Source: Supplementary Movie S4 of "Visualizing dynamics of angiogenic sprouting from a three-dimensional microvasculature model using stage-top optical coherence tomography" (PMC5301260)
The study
The authors line needle-made channels in collagen gel, inside a PDMS microdevice, with human umbilical vein endothelial cells (HUVECs), and use stage-top optical coherence tomography (OCT) to follow the living vessels in 3D as an in vitro model of angiogenesis.

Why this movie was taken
To follow part of one vessel, made with a 120-µm needle, over days 0-7. Vessels were pre-cultured for 2 days, then given VEGF (50 ng/mL) from day 0. There is no stain: grey-white is OCT light scattering from cells, rendered in 3D in ImageJ; in the cross-sections the lumen is black. Surrounding collagen signal was reduced by filtering, so stray fragments or gaps may come from processing. Single view; voxel 2.56 µm, beam diameter 10 µm. Eight frames, probably one per day; no clock or scale bar.

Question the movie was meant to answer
Does the 3D shape of the vessel wall and its surroundings change over the week with VEGF, and if so how, when and where?

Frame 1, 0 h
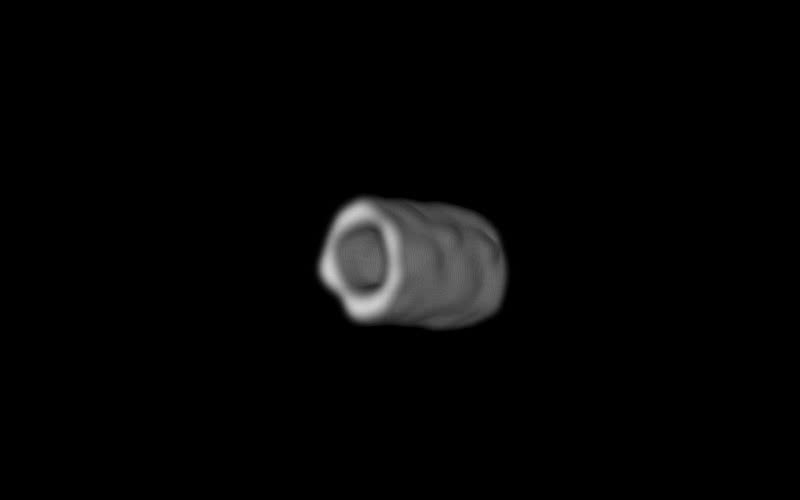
This vessel is a tube of HUVECs lining a channel in collagen gel, standing in for a small parent vessel. In such linings, endothelial cells typically join through VE-cadherin junctions, anchor to matrix through integrins and keep a lumen open. VEGF, acting mainly through VEGFR2, can loosen those junctions and drive migration and proliferation; some cells become tip cells that digest and invade collagen, while Notch signalling holds their neighbours back as stalk cells. The experiment asks whether a week of VEGF turns this smooth lining into one that sprouts, widens or remodels its surroundings.

At day 0, after two days of pre-culture, the endothelium already forms a continuous wall around a single open lumen, seen as an unbroken scattering ring at the cut end. The wall is uneven, with a blunt bulge and a notch on one flank and shallow folds along its outer surface; these could reflect cell clustering, locally compacted collagen or an irregular needle-made channel. No sprout extends into the gel, so the cells appear quiescent in shape, though early signalling would be invisible here. The ring cannot be read as cell thickness, because the 10-µm beam broadens a monolayer probably only a few micrometres thick.

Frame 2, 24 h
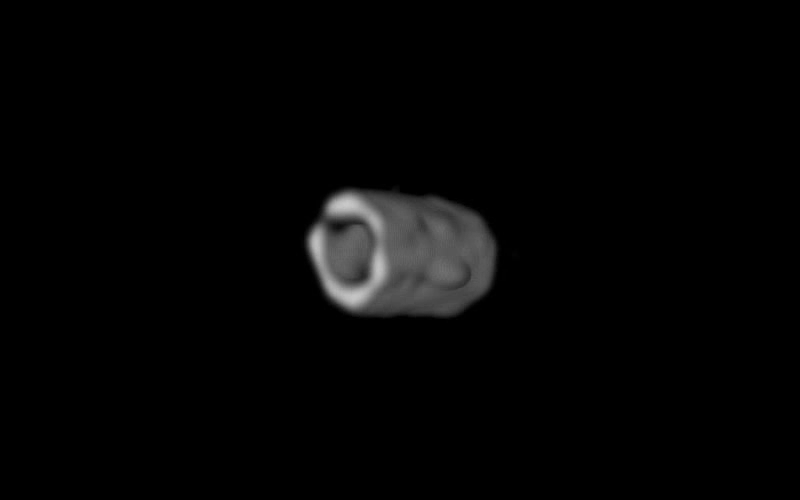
After about a day in VEGF, the endothelium has begun to change shape locally while keeping its overall tube form. A rounded mound now stands out from the flank partway along the vessel, with a shallower swelling beside it, where the wall had only soft folds before. The mound is broad and blunt, so it probably involves several cells bulging or piling into the collagen, perhaps an early bud. Cells compacting collagen against the wall could look similar, and no slender sprout is visible yet.

At the cut end, the wall has thinned on the near flank and its ring is broken on the far one. VEGF-loosened junctions and cells moving apart could open such a gap, as could an outgrowth starting there, but a weakly scattering stretch removed by filtering, or a slightly different cut plane, would also produce it. The lumen stays open at much the same calibre, so neither collapse nor general widening has begun.

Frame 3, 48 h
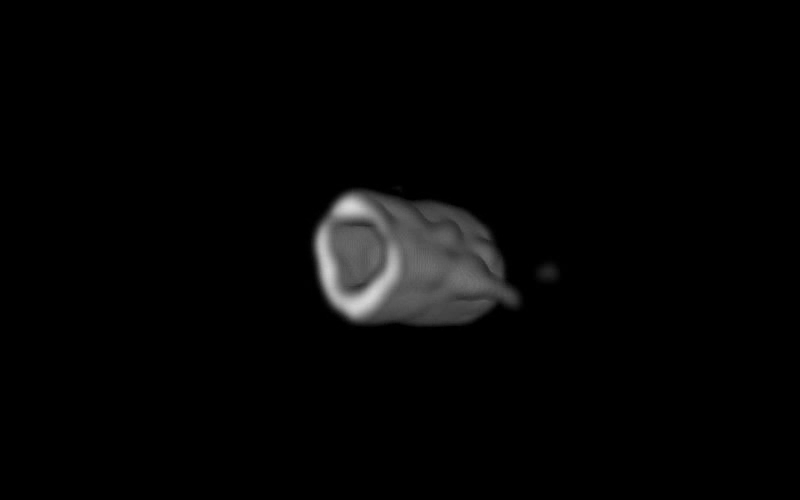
The endothelium has moved from bulging to sprouting. The mound of the previous day now rises from a broad base and tapers into a finger reaching into the collagen, past the vessel's outline. This supports reading it as a bud rather than passively compacted gel. A leading tip cell is probably pulling on and digesting collagen, with stalk cells following from the wall, though single cells and any lumen inside the sprout cannot be resolved. The shallower swelling beside it has sharpened into a blunt knob among deeper folds, so several sites are remodelling but only one has clearly elongated, as tip-cell selection would predict.

A separate fragment lies beyond the vessel. It could be part of a sprout whose link is too thin to detect, a migrated cell or a filtering remnant.

The parent lumen stays open and more angular, with at most a slight gain in area (about a tenth). The far-flank gap has largely filled, but the wall is still thin or weakly scattering at that spot and along part of the near flank, so the site is not fully restored. It may be a stretch of thinly spread cells, or one the filter renders poorly.

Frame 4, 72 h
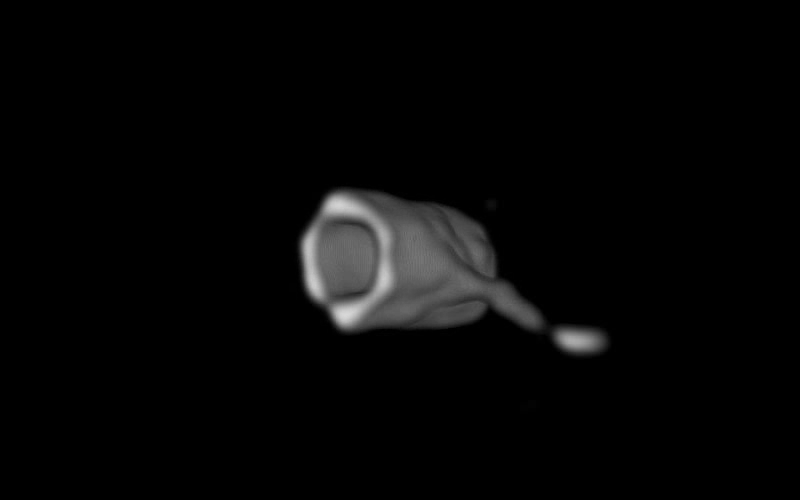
The main sprout has become a long, cord-like process, now reaching roughly a vessel diameter into the collagen if the bright segment just ahead belongs to it. That segment lines up with the cord across a narrow gap bridged by only a very faint signal, probably a thin or weakly scattering link, though a detached leading cell is possible. Its brightness resembles the vessel's cut wall, so the sprout may be cut by the edge of the imaged volume and continue beyond. The earlier fragment is no longer where it was, and one daily step cannot show whether it joined the sprout.

The parent wall funnels into the sprout's base, as if stalk cells were feeding in behind a pulling tip. The neighbouring knob has flattened or merged into this slope, consistent with Notch-mediated suppression or with cells being recruited into the winner.

The parent vessel is also widening: the lumen at the cut end now covers about 40% more area than at day 0, while the outline deeper along the vessel is hardly wider. Endothelial growth, collagen digestion or cell traction could enlarge the channel, and a shifted cut plane could contribute. The ring is interrupted at two places on the far side, one where it broke at 24 h, so the stretched wall may be thin there. Whether the cord is hollow is unresolved.

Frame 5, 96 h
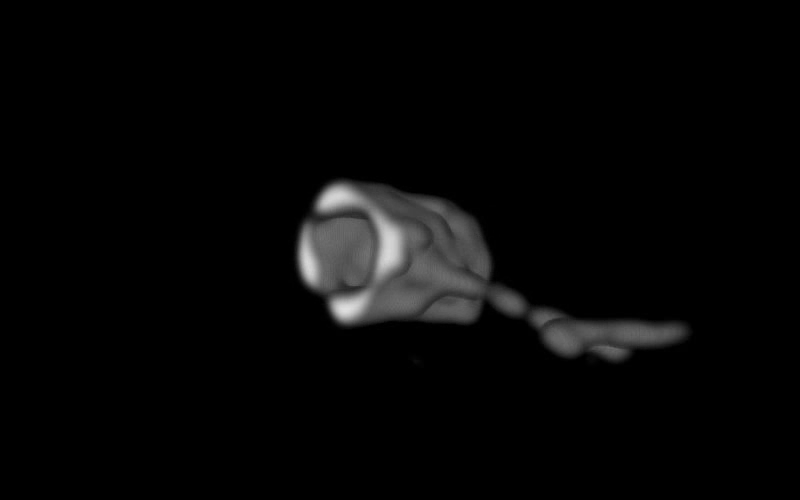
The sprout keeps invading the collagen and now appears to be branching. Its far end has advanced by about half a vessel diameter in projection, and what was a single leading segment is now a thicker cord with a blunt lobe at its bend and a short spur beneath. A second tip cell may have arisen there as Notch restraint eased, though migrating cells bunching up would look similar. The far end no longer has the bright cut-like face, so it probably ends inside the imaged volume, weakening the earlier idea that the edge truncated it.

Behind it, the stalk is a bead between two necks. The outer neck lies close to the gap seen at 72 h and is now better joined, so the leading segment was probably linked to the cord all along. The neck at the root is new: leading cells may be drawing the stalk out faster than cells arrive from the wall. Necks below resolution could exaggerate this, and regression at the root is possible.

The parent endothelium has formed new rounded bulges on the flank near the cut end, where the wall is also thicker, suggesting fresh cell clustering or budding. The lumen keeps its enlarged size, about half again its day 0 area. The two far-side interruptions in its ring persist and are wider, so the wall there may be thinning, although filtering could still hide a weakly scattering stretch.

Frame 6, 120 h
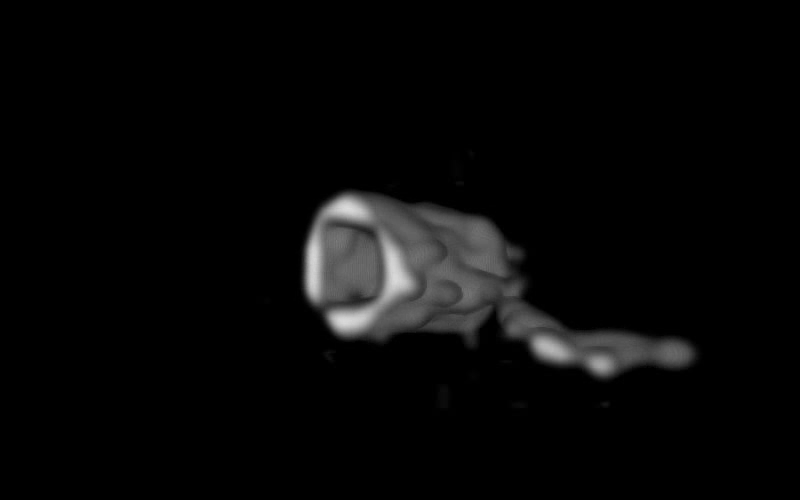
The sprout has shifted from lengthening to thickening and branching. Its beaded stalk has filled into a continuous, wider cord, as expected if stalk cells migrated in or divided behind the leaders, which weakens the regression reading. Its root at the parent wall is still thin. The tip is now rounded and has gained almost no ground relative to the vessel, so its leading cell may have stalled or turned. The lobe and spur now end in bright, cut-like faces, probably because these branches grew out through the edge of the imaged volume; my 96 h doubt about truncation applied only to the far tip.

The parent endothelium is activating at more sites: a flank bulge has become a wedge at the cut end, another knob stands near the sprout's base, and short spikes project below and from the far end. These may be new buds, though the faintest could be filtering remnants. The lumen is squarer and keeps the enlarged area reached by 96 h. The upper far-side interruption in its ring has mostly filled, but the lower one remains and the wall is thin at another corner, so the lining seems to thin repeatedly at the corners of the square. Stretching there, or weak scattering from obliquely lying wall, would explain it.

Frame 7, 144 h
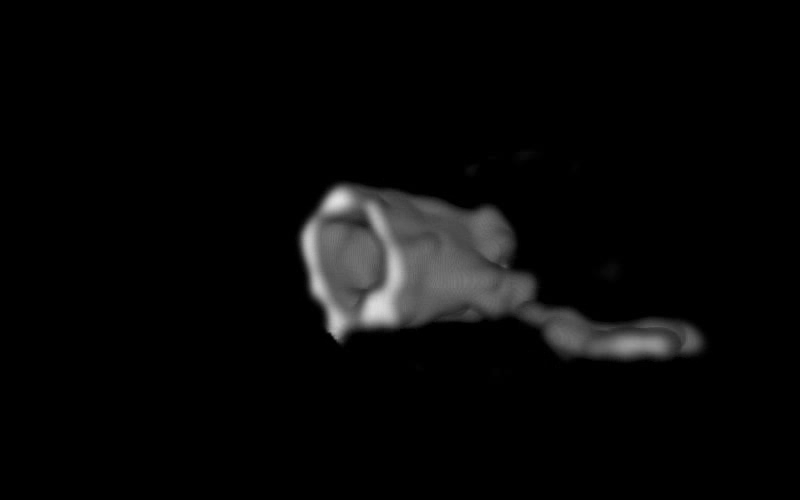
The sprout is consolidating rather than advancing: its cells have rearranged into a rounded swelling near the root and a thick cord beyond it, while the far tip has barely moved. The parent wall now funnels smoothly into a broad, blunt base, probably as endothelial cells move toward the outgrowth, though the neck beyond it remains narrow.

The two cut-like faces of 120 h are replaced by one long face farther along. The sprout may therefore be a wavy cord grazing the edge of the imaged volume, so my lobe and spur need not have been true branches.

The flank's wedge and knobs have smoothed away and the spikes below have gone, so most of those extra sites did not become lasting sprouts. Cells may have spread back into the wall or been held back by Notch. A large rounded bulge at the far end is the exception, perhaps a new bud.

The lumen has enlarged again, to about 1.7 times its day 0 area, mainly by extending downward into a taper. The ring has a gap beside that taper and weak stretches above, near corners that were thin before. The wall's lowest edge ends in an unnatural step-like cut, so processing may have removed part of it; a rupture cannot be inferred.

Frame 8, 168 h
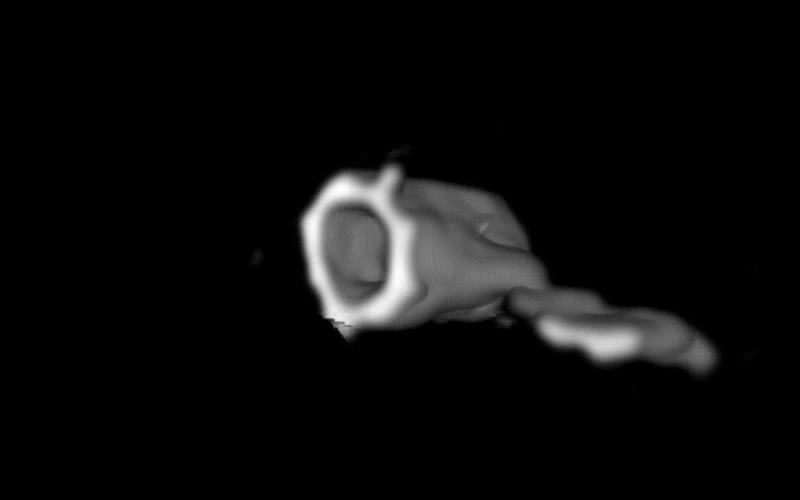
By day 7 the endothelium has thickened both its parent wall and its main sprout, around a lumen still open and now about 1.8 times its day 0 area, roughly a third wider in diameter. The cut wall is for the first time since 0 h a complete ring, about 40% broader and also brighter, so the corners that looked thin all week are bridged. Cells dividing, piling up or compacting collagen could thicken it, but a stronger signal or looser filtering would also thicken wall and sprout together and hide thin places.

The sprout has become a broad, lumpy cord from near its root, as if more cells filled the stalk, and shows a larger bright cut-like face, so more of it reaches the edge of the imaged volume. Its tip tapers and has advanced only slightly. The narrow neck is no longer distinct, although the cord overlaps the parent's funnel and their join is unclear.

A short spike now projects from the wall at the cut end, perhaps a new bud. The far bulge has merged into a broad shoulder, weakening my reading of it as one. Over the week, several sites bulged, but only one sustained a long sprout, mostly lengthening over days 2–4 and thickening afterward, while the parent lumen at the cut end widened from about day 3.

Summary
HUVECs line a collagen channel as a tube around an open lumen. In endothelium generally, VEGF drives matrix degradation and migration, while Dll4–Notch signalling limits how many cells become tip cells and directs neighbours to the stalk (PMC5933922). At 0 h the wall was continuous and sprout-free. By 24 h it bulged locally, and by 48 h one bulge had become a finger reaching into the collagen. By 72 h this sprout reached about a vessel diameter and by 96 h clearly more, with narrow necks along its stalk. By 120 h the stalk had filled in, and the tip advanced only slowly through 168 h while the cord thickened. This fits leading cells invading first and followers populating the stalk later, although individual cells are unresolved. Other flank bulges, clearest at 96–120 h, mostly smoothed away. The parent lumen stayed open and widened: its area at the cut end was unchanged at 24 h, about 40% larger at 72 h and about 80% larger at 168 h. The ring stayed interrupted or weak at its corners from 24 to 144 h and was complete, thicker and brighter at 168 h; no rupture was established.

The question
The movie answers this partly. The wall's 3D shape clearly changes in two ways. One flank site bulges at 24 h, sprouts at 48 h, elongates by 72–96 h, then thickens from 120 h to 168 h. The vessel also widens at its cut end from about 72 h, while its outline farther in hardly changes until late, so a shifted cut plane may add to this. The wider companion vessel (Movie S5) also widens and sprouts, which supports both as shared responses. Comparing 0, 48, 96 and 168 h shows this best. Changes in the surrounding collagen cannot be judged, because its signal was filtered out. Without a no-VEGF vessel, the movie cannot attribute sprouting or widening to VEGF. Wall thickening, gaps and fragments remain uncertain because filtering or signal strength may vary, and the sprout's apparent cut faces suggest part of it lies outside the imaged volume.

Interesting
First, the sprout's bright, cut-like faces at 120 and 168 h show no dark centre. The sprout may be a solid cord, not yet a perfused branch. Confidence is low to moderate, since a grazing cut or the 10-µm beam could hide a narrow lumen. Perfusing fluorescent dextran and confocal imaging of VE-cadherin and podocalyxin would test this.

Second, the stalk's faint join at 72 h and necks at 96 h give way to a continuous cord at 120 h, suggesting that leaders outpace followers, which then catch up. Confidence is moderate for the filling-in and low for the cause, since the outer neck was already better joined at 96 h and thin links may be missed. Nuclear-labelled HUVECs imaged every hour, with EdU, would separate migration from division.

Third, the parent wall funnels into the sprout's base while most other bulges vanish and the lumen widens. One sprout may recruit neighbouring cells or suppress rivals through Notch, or its pulling may deform the wall. Confidence is moderate for the pattern and low for the mechanism. Mosaic cell labels, Notch inhibition, and collagen traction imaging with or without a myosin inhibitor would help distinguish these.

